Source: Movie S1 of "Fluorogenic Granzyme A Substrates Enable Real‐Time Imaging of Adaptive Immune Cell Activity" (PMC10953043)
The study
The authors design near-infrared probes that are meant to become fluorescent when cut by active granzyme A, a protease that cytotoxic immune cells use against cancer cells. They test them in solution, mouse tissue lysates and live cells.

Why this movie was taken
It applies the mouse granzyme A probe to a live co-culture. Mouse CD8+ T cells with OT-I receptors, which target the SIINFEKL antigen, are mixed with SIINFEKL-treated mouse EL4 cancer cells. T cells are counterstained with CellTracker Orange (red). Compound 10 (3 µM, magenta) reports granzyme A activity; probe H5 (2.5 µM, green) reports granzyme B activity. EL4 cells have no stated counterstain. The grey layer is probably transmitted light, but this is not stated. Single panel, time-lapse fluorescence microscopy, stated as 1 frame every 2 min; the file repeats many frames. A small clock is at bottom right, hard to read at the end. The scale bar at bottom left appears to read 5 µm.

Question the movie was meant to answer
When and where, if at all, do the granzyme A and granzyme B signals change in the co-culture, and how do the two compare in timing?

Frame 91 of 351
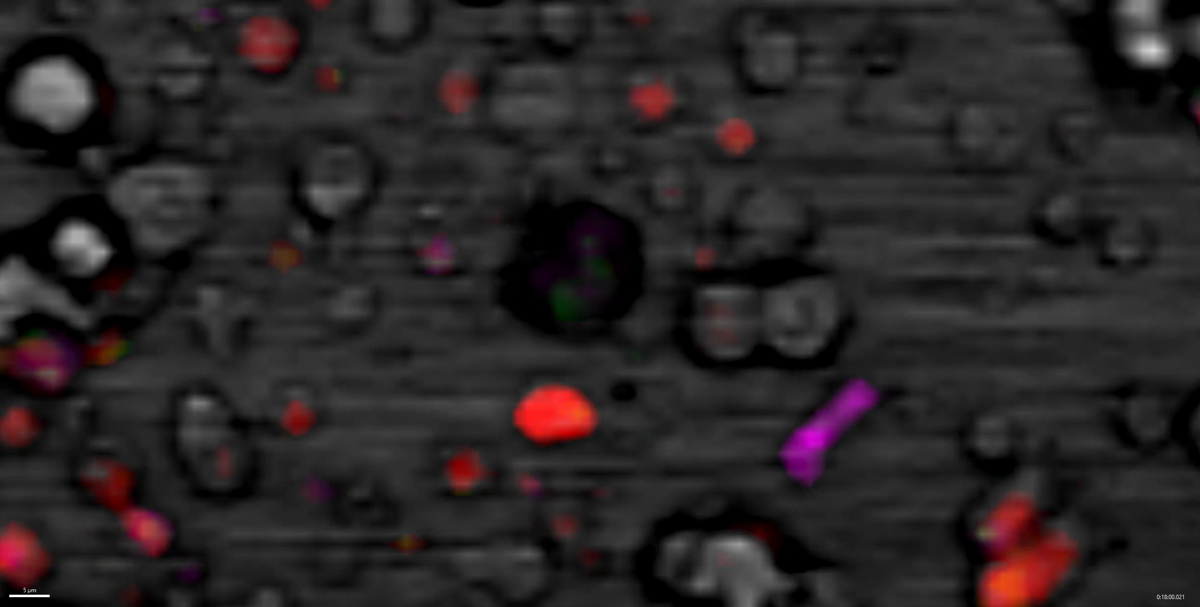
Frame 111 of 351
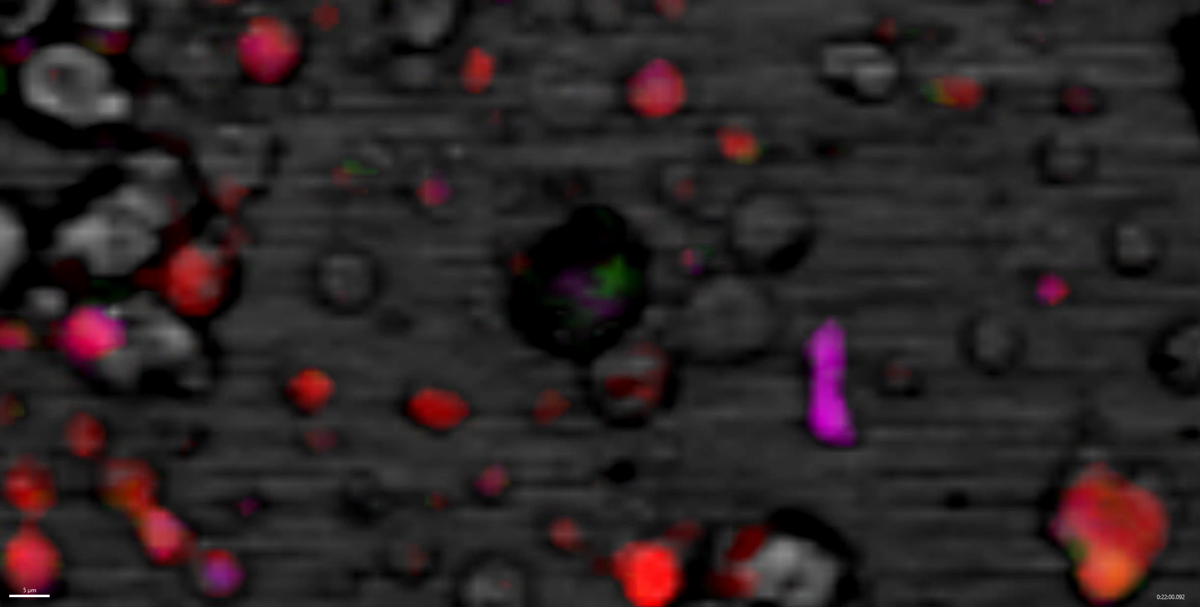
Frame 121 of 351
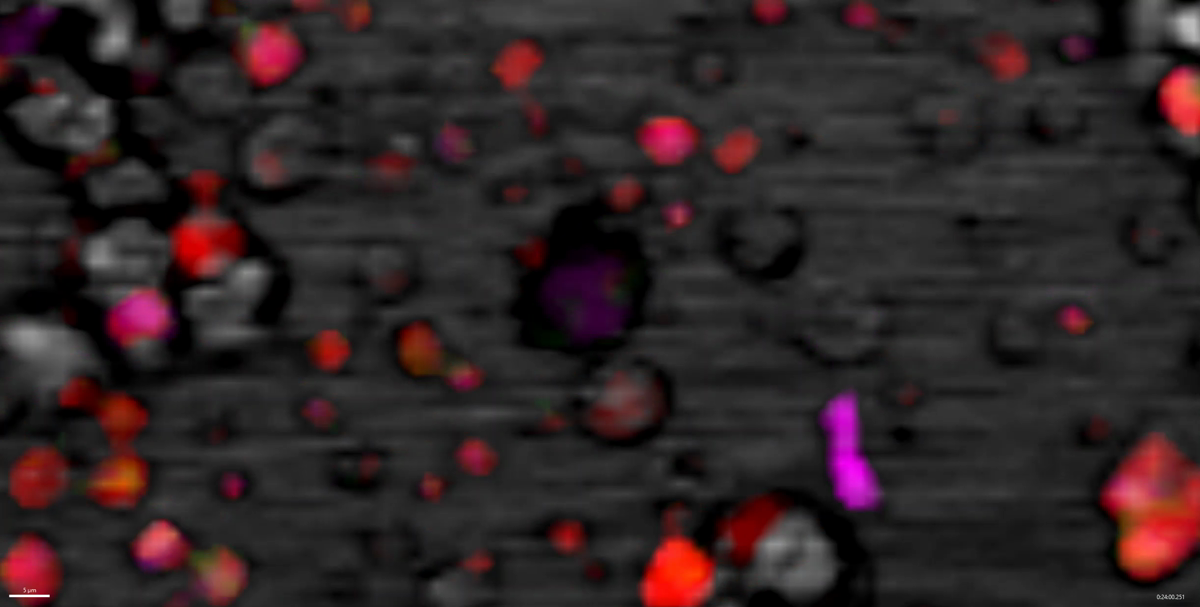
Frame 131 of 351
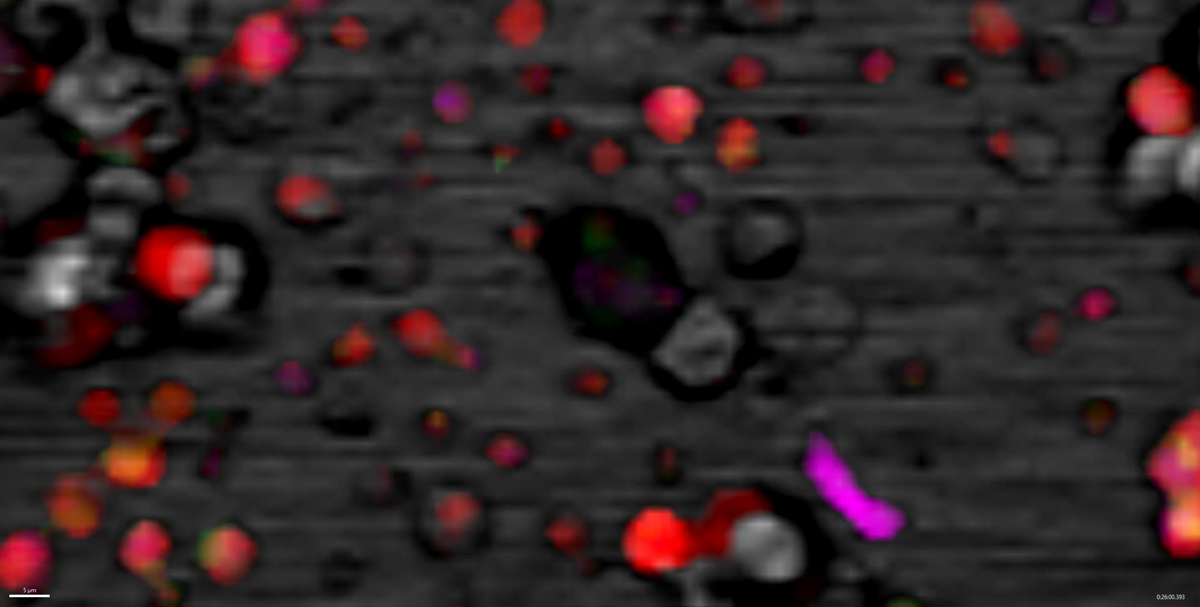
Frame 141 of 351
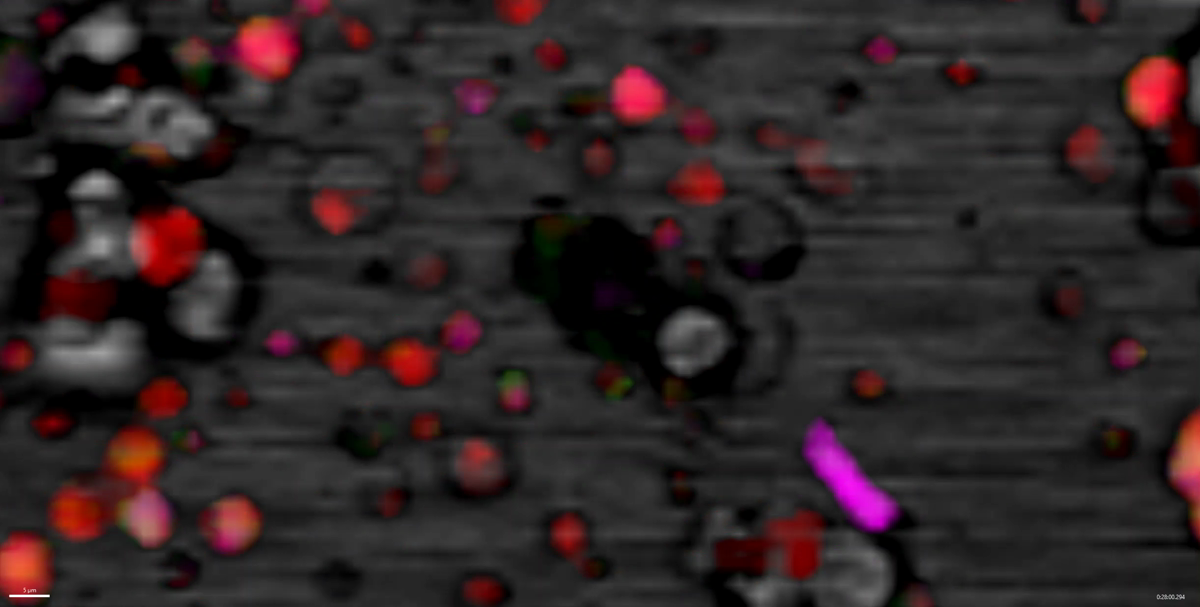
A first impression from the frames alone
T cells differ in probe signature: some mainly compound 10, some mainly H5, and some bright ones neither. Seen: some CellTracker-positive bodies blend with compound 10, others blend with H5, and several of the brightest CellTracker cells show neither clearly. In the cluster a smaller compound 10-rich cell lies near a brighter CellTracker cell with little compound 10 for many intervals from 36 min. The difference between neighbours argues against simple CellTracker bleed-through into the compound 10 channel. Established: cytotoxic T cells can differ in granzyme content. Inference: the probes may reveal granzyme A-rich and granzyme B-rich T cells or different activation states; unequal uptake, acidic trapping, dying cells or depth are alternatives.

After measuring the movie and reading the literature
Stained immune-cell bodies keep different probe colours
In one movie, a few red-stained bodies assumed to be T cells keep either a granzyme A-probe tint or a granzyme B-probe tint for many minutes, but nothing in the movie tests whether this reflects granzyme activity, dying cells, uneven dye uptake or focus.

What cannot be tested comes first: this movie has no granzyme-deficient cells, inhibitor, viability dye, single-dye control or z-stack. It can show that bodies differ in colour, not why.

The first reader saw red-stained bodies, taken as T cells, with a compound 10 tint, an H5 tint, or neither. I measured blue minus green in each body at the 36 real time points. Differences between bodies last longer than chance allows: intraclass correlation 0.63 in 37 tracks, against at most 0.29 when values were swapped only among bodies within 20 um. The strong cases are few. Ten of 37 tracks qualify, and 8 of 10 never reverse. After inspecting the crops, dropping one mixed track and joining probable repeats, about seven distinct bodies remain: five magenta and two green. Five of seven never reverse; two do. The clearest contrast is one green and one magenta body 6-10 um apart, opposite over nine shared time points.

The cluster pair is real in part. The small body is magenta in 12 of 14 time points and never green. Its bright neighbour is neutral in 7 of 13 but green in 6 of 13, so 'neither' does not describe it. Elsewhere 'neither' cannot be told from equal amounts of both.

Separate granzyme A-rich and B-rich cells are possible. Granzyme expression is uneven in human CD8 cells and distinct in mouse ones, and the source paper discusses granzyme leakage inside activated cells. Against it, the nearest paper opened, using the same H5, Cell Tracker Orange and EL4 system, says H5 does not fluoresce in T cells. Green bodies are therefore odd, and damage or fragments, uneven uptake, or green leakage are live options. Compound 10 leaves signal in granzyme A-knockout lysates and its channel lights a CellTracker-free rod here. My preferred reading, cell condition and uptake, also has evidence against it: size, brightness and movement do not predict tint, and cathepsin B leaves compound 10 intact. Focus and rendering remain open, since bodies appear and fade together, although tint does not track brightness within a body.

The paper discusses activity in EL4 cells. Fig. 6d displays differently tinted bodies without comment, and the supplement has no per-T-cell analysis in what I read. There is no second movie.

Verdict: lasting colour differences are seen in a handful of bodies; the cause is untested. The useful outcome is a caution that tint in CellTracker bodies should not yet be read as granzyme content.

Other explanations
1. T cells with different active granzyme A and B (first reader), about 20%. For: opposite-signed neighbours; uneven GrA/GrB in human CD8 cells at day 7; distinct mouse Gzma and Gzmb expression; the source paper cites granzyme leakage from granules inside activated immune cells and shows inhibitor-sensitive compound 9 signal inside NK-92 cells. Against: H5 reported silent in T cells; in that preprint in vitro activation induced Gzmb but not Gzma, which does not favour GzmA-rich in-vitro cells; no control here.

2. Optical or display effect (axial colour offset, low counts, thresholds, rendering), about 25%. For: flicker; focal level changes during the movie; bodies appear and fade together; 2 of 7 bodies reverse. Against: tint does not follow CellTracker brightness within tracks (median r 0.06); neighbours keep opposite tints; lateral magenta-green offset is small (3.5 px, about 2 SE). Axial offset is untested.

3. Dye or cleaved probe acquired from EL4, about 10%. Methods describe EL4 loading with both probes and washing for flow cytometry; loading for the movie is not stated separately. No transfer was tracked.

4. Linear CellTracker bleed-through, about 5%. Against for magenta: the brightest detections are mostly neutral (79%, with repeats of the same cell). Green leakage is less excluded: the bright cluster cell is net H5 in 6 of 13 points. Fig. S14 does not include CellTracker Orange.

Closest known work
PMC9061857 (opened), nearest: same H5 probe, Cell Tracker Orange OT-I cells and EL4 targets. States that H5 marks target cells and not T cells. Left as new: two CellTracker bodies net green over 8-13 time points, and co-imaging of compound 10.
PMC13321319 (preprint, opened): GzmA and GzmB expression are distinct in mouse CD8 T cells; expression, not activity in live co-culture.
PMC3208563 (opened): GrA, GrB and perforin heterogeneous in human CD8 cells at day 7, homogeneous by day 17; protein staining.
PMC12703428 (passages opened): GzmA activity-based probes in NK-92 cells; no two-granzyme map per T cell in the passages read.

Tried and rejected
Repeated frames as false persistence: removed by using 36 unique time points. Frame-wide shifts: mean residuals mostly within 6 (extreme -9.0 with 4 bodies), and the null was kept within time points. Regional shading: rejected by the local shuffle. Broken tracks counted twice: found and corrected, 10 tracks to about 7 bodies; the merging is by position and eye. Size, brightness, step length as predictors: no significant relation, so the dying-cell reading gains no support from them. 'Neither' against 'both': not separable in blended RGB. CellTracker-free patches: 42 of 183 magenta and 112 of 222 green patches lack CellTracker excess, so probe colour is not confined to T-cell bodies. Literature searches found no two-granzyme activity map per T cell; weak evidence of absence.

